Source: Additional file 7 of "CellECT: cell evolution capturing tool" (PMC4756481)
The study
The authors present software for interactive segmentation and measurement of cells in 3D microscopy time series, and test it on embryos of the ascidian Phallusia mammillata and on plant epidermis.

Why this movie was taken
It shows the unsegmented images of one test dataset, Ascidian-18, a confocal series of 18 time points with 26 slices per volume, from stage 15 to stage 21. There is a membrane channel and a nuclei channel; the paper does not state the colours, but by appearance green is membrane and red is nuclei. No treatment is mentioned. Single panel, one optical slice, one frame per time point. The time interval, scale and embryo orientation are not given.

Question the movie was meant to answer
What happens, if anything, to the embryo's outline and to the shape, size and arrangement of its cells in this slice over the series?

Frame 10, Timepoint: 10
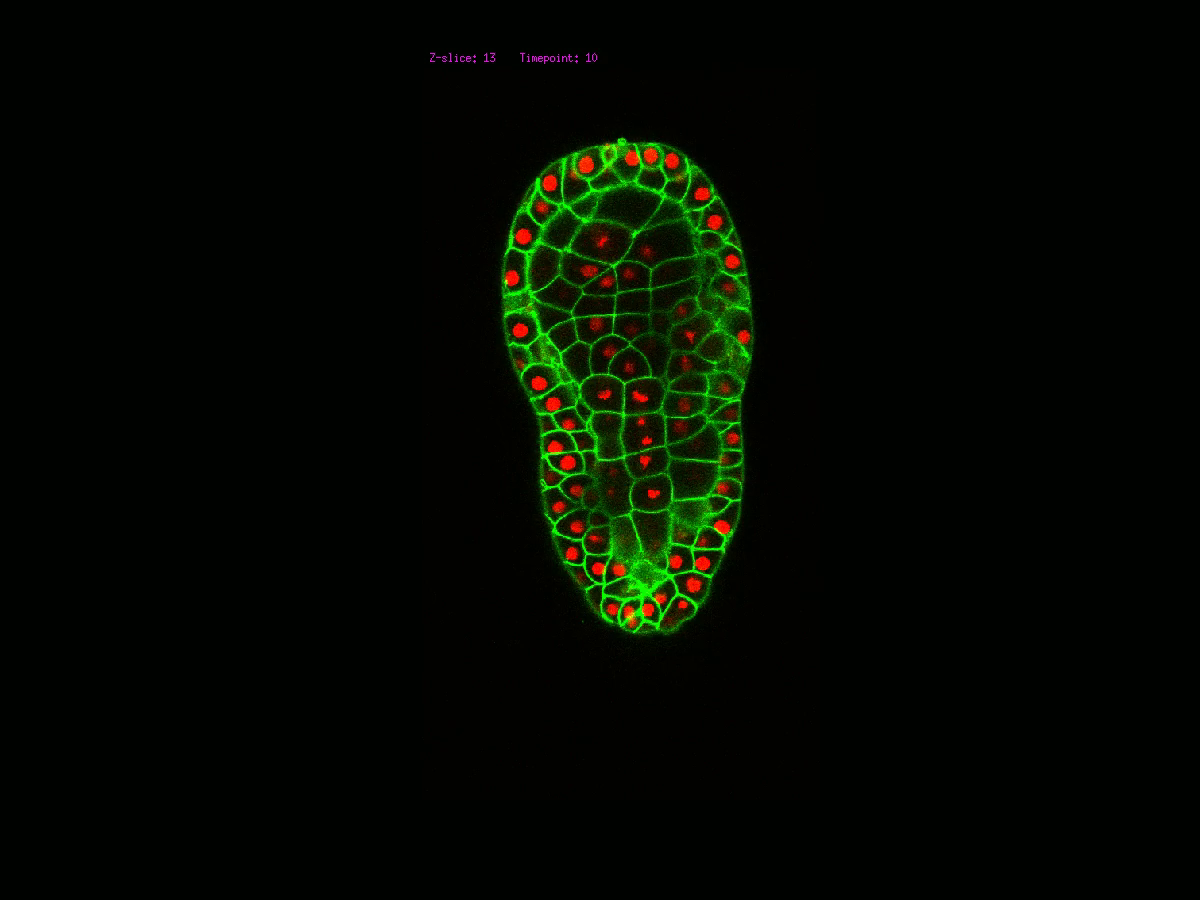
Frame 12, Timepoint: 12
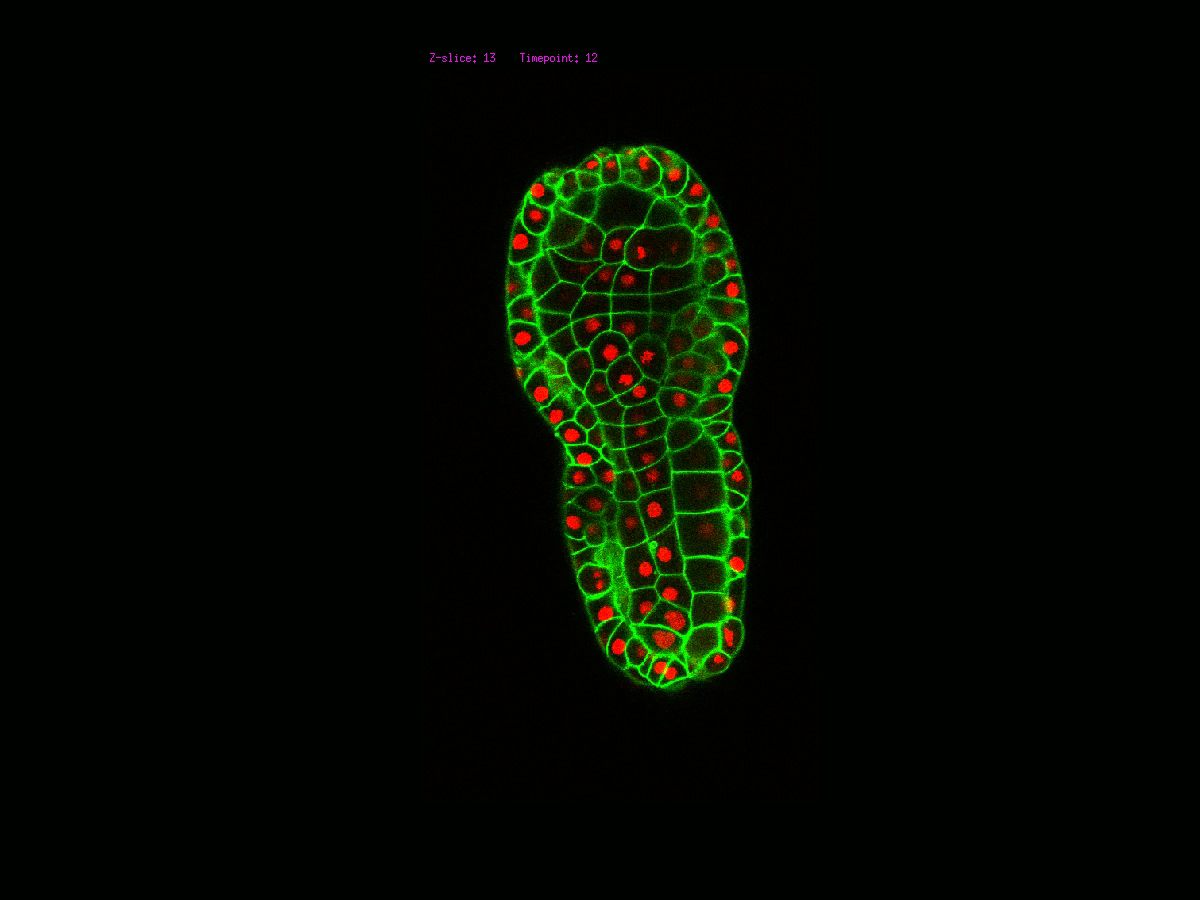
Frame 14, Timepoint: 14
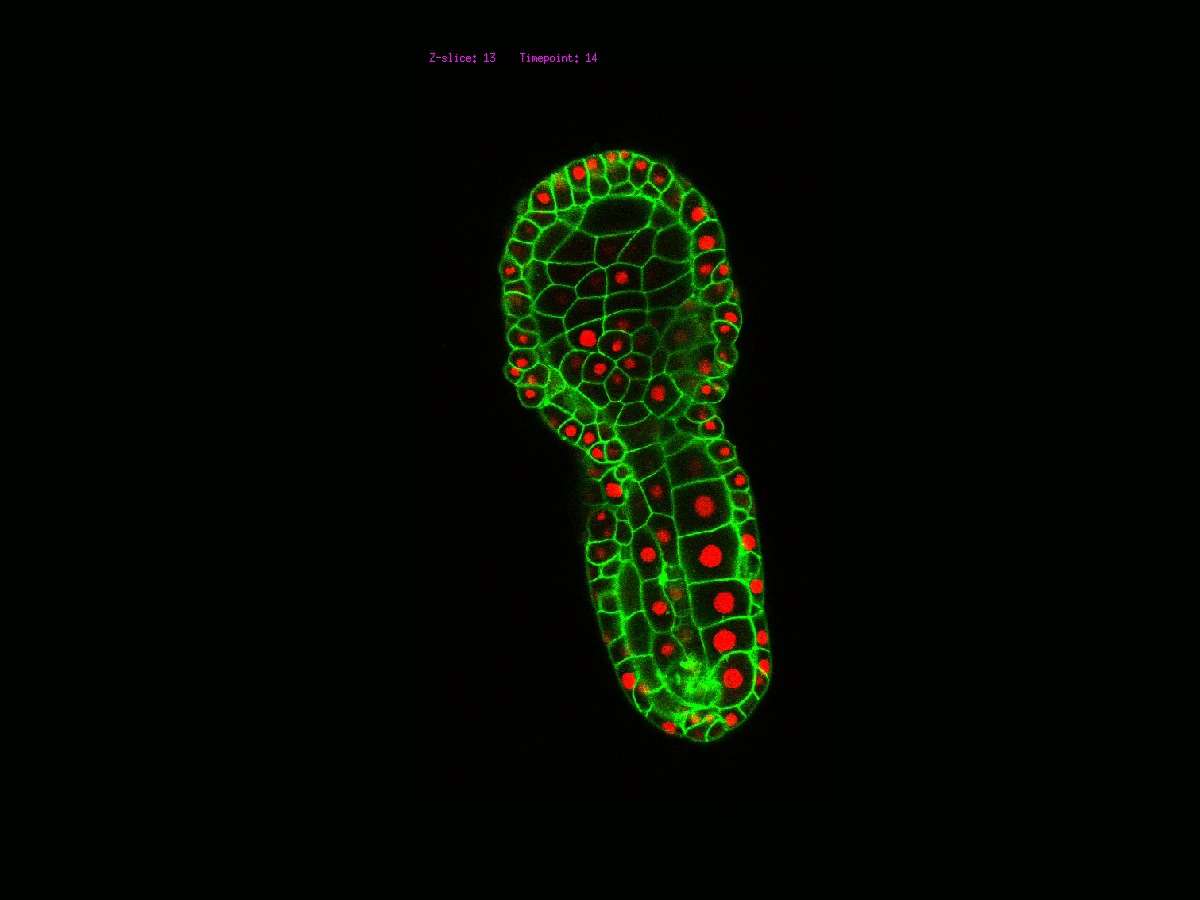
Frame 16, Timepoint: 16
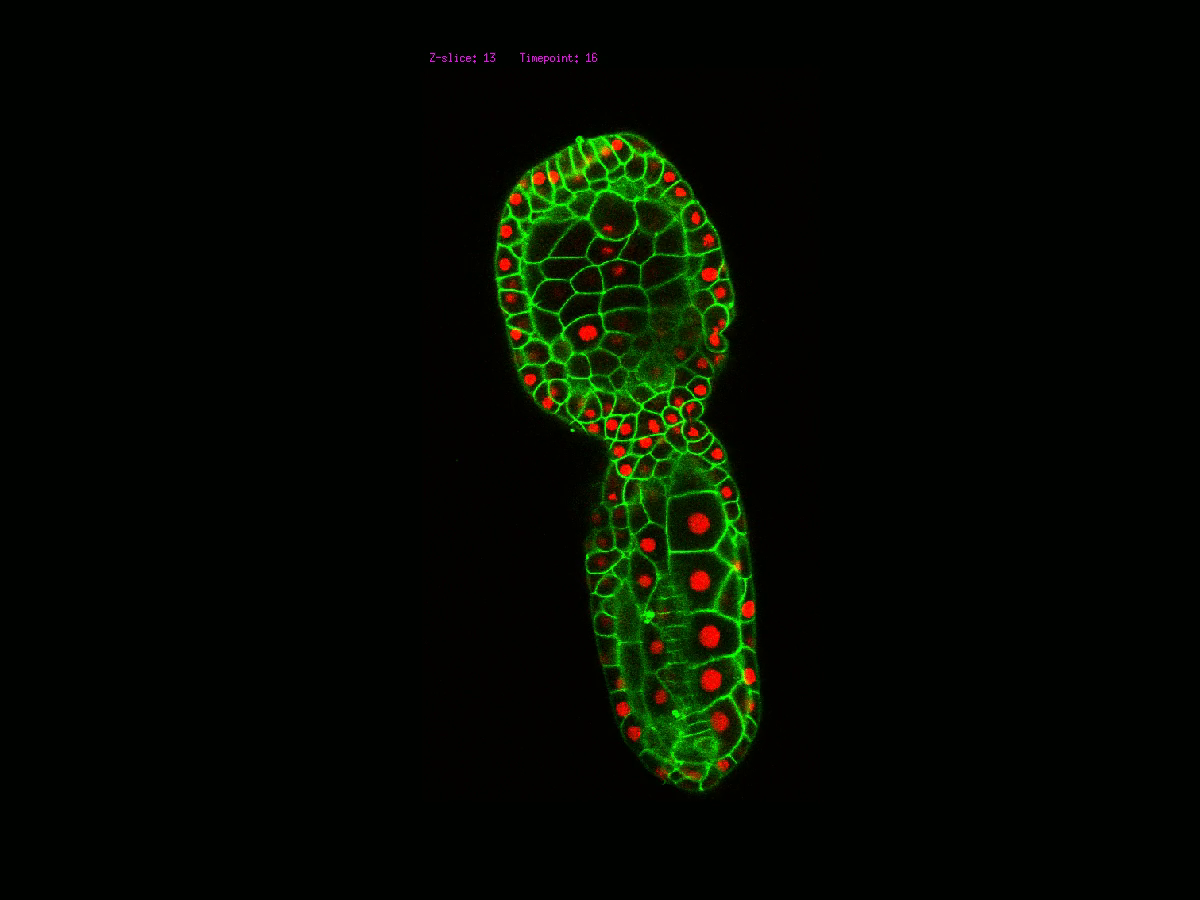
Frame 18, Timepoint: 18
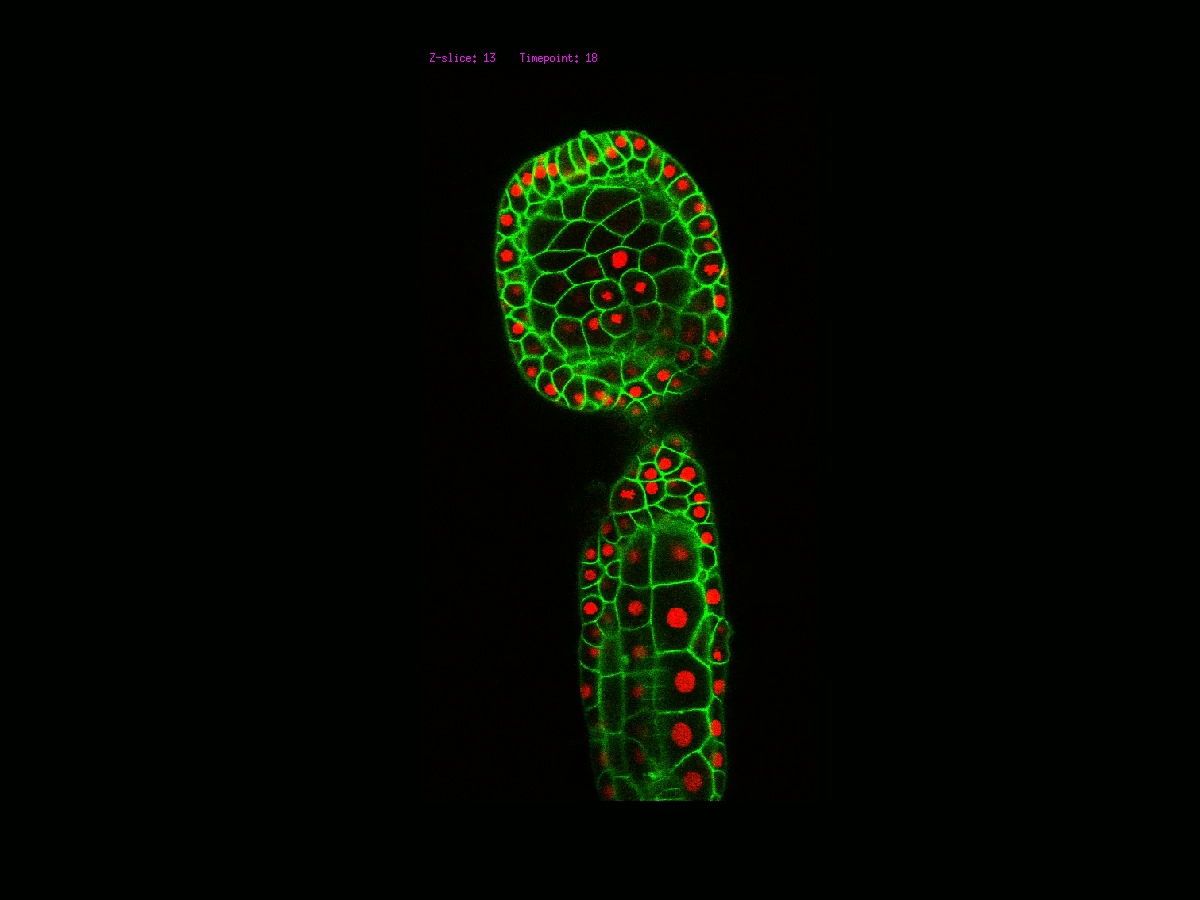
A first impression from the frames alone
Two staggered strand cells slip into single file, so an intercalation-like event may be caught in the strand. Frames: at 12-13 the midline core still holds staggered nuclei in two columns. A neighbouring pair can be followed to 16 beside a persistent bright membrane spot. Their sideways offset shrinks to almost nothing while their spacing along the tail roughly doubles by eye. The large muscle-like nuclei spread by only about 14% between 14 and 16. Inference: uniform stretch cannot explain the change in spacing, so the strand cells probably exchange neighbours, one wedging in front of the other. The notes describe the single row but not this pairwise slip. In ascidians generally, intercalation is studied mainly in the notochord. Tail roll could mimic part of the alignment.

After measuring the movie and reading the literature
Gut-strand cells line up into single file
In one sea-squirt embryo with a lengthening tail, one staggered pair of cells in the strand probably beneath the notochord (1 of 1 pair followed) comes into single file, which suggests, but does not prove, that two columns of cells slot together into one.

What could not be tested comes first. Only one optical slice is supplied between the first and last time points, so cells cannot be followed in depth at 11-17. There is no tissue marker and no second embryo.

The first reader saw two staggered nuclei in the tail core fall into line. The pixels agree, for one pair of one followed. From timepoint 13 to 18 its spacing along the tail rises steadily from 14 to 52 px while its sideways offset falls from 21 to under 3 px. The muscle row beside it lengthens only 1.37-fold. Muscle is a fair ruler, because in Ciona it is reported to elongate without changing neighbours. Two strand cells further back stretch 1.26-fold by timepoint 16, like the muscle (1.20-fold). The extra separation, 3.8-fold overall, belongs to the staggered pair.

Roll could hide a sideways offset in depth but could not lengthen spacing along the axis. The file labelled Additional file 5 is really the raw depth stack at timepoint 18 (its slice 13 correlates at 0.99 with the main movie's last frame). There six bright nuclei lie within 10 px sideways over slices 12 to 16. A weak seventh peak lies about 10 px beside the file, and the pair itself is two slices apart in depth, so some offset may have gone into depth. The row lies under the disc-stacked notochord on the presumed ventral side, so it is probably the endodermal strand.

A wider zipper is possible. At timepoint 12 six nuclei alternate right and left in two columns; at 18 six lie in file. One cell that touched the next left-column cell at 13-15 has another nucleus between them at 17-18. But the presumed wedging cell was not tracked at 13-16, and could have come into the plane as the tail tilted. The plane also shifts between 12 and 13. The original pair still appear to be neighbours at 18. So alignment of one pair is shown; exchange of neighbours is inferred from one case; cause is untested.

The source paper measures shape and volume in four groups and does not treat the strand in what I looked at; Additional file 9 was not opened. The nearest paper opened, PMC8718802, describes two rows interdigitating in the notochord at overlapping stages. I found no description of how the strand's file forms, but key anatomical papers were not reachable. I rate this a modest result: a known kind of rearrangement, probably in a less-studied tissue.

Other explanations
1. Roll, pitch or plane change with no rearrangement (about 15%). For: plane shift tp12-13; A and B end two slices apart in depth. Against: x3.8 axial growth; narrow file in the tp18 stack.
2. Shape change without exchange for this pair: staggered cells elongate and straighten while staying neighbours (about 30% for A-B alone). For: A and B still adjacent at tp18. Against: unequal spacing along the strand (A-B x2.6, C1-C2 x1.26 by tp16), and X appearing between A and C1.
3. X is simply a cell from below coming into the plane as the tail tilts (about 30% for X). For: X is brightest at z15 and faint in slice 13. Against: at z14-15 it occupies the file between A and C1, which had touched in slice 13; contact in other slices at tp13 is unknown.
4. Wrong links between frames (about 10%). Against: smooth change over six frames beside the same muscle cells.
5. Nerve cord, not strand (about 15%). Against: one cell wide, presumed ventral. No marker.
6. Division adds X (under 5%). Mitoses are seen in the core at tp10; I saw none in it at tp13-18.
These overlap and do not sum to one.

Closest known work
Nearest opened: PMC8718802 (passages), Ascidiella staging: notochord cells form left and right rows at stage 17, interdigitate and finish at stage 21; endodermal strand only labelled. Same geometry and overlapping stages; different tissue and species. What is left as new: a measured alignment of one strand pair in Phallusia and a one-file end state for six nuclei.
PMC2966392 (opened, passages): Ciona notochord convergent extension to a single array; ephrinB in the strand. Different tissue.
PMC8256262 (opened, passages): strand lies immediately ventral to the notochord; compared with the hypochord's row of single cells. No account of row formation in the passages read.
PMC1934933 (opened, passages): muscle extends without intercalation; supports muscle as the ruler.
PMC8688927 (opened, passages): about 20 strand cells in Ciona; position only.
PMC12169852: title and opening only, not opened.
Nakamura 2012 (cited in PMC8688927) and a Hox10 strand study recalled from memory were not reachable and may describe row formation.

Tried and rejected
Stretch at the muscle's rate as the whole cause: rejected, x1.37 against x3.8. Roll alone: rejected by axial growth, but a partial contribution is not excluded. Automatic z-centring of named nuclei failed and was dropped. Following X through tp13-16 failed: faint nuclei there lie among notochord bands. No other depths are supplied for tp12-17. Demo movie: no use.

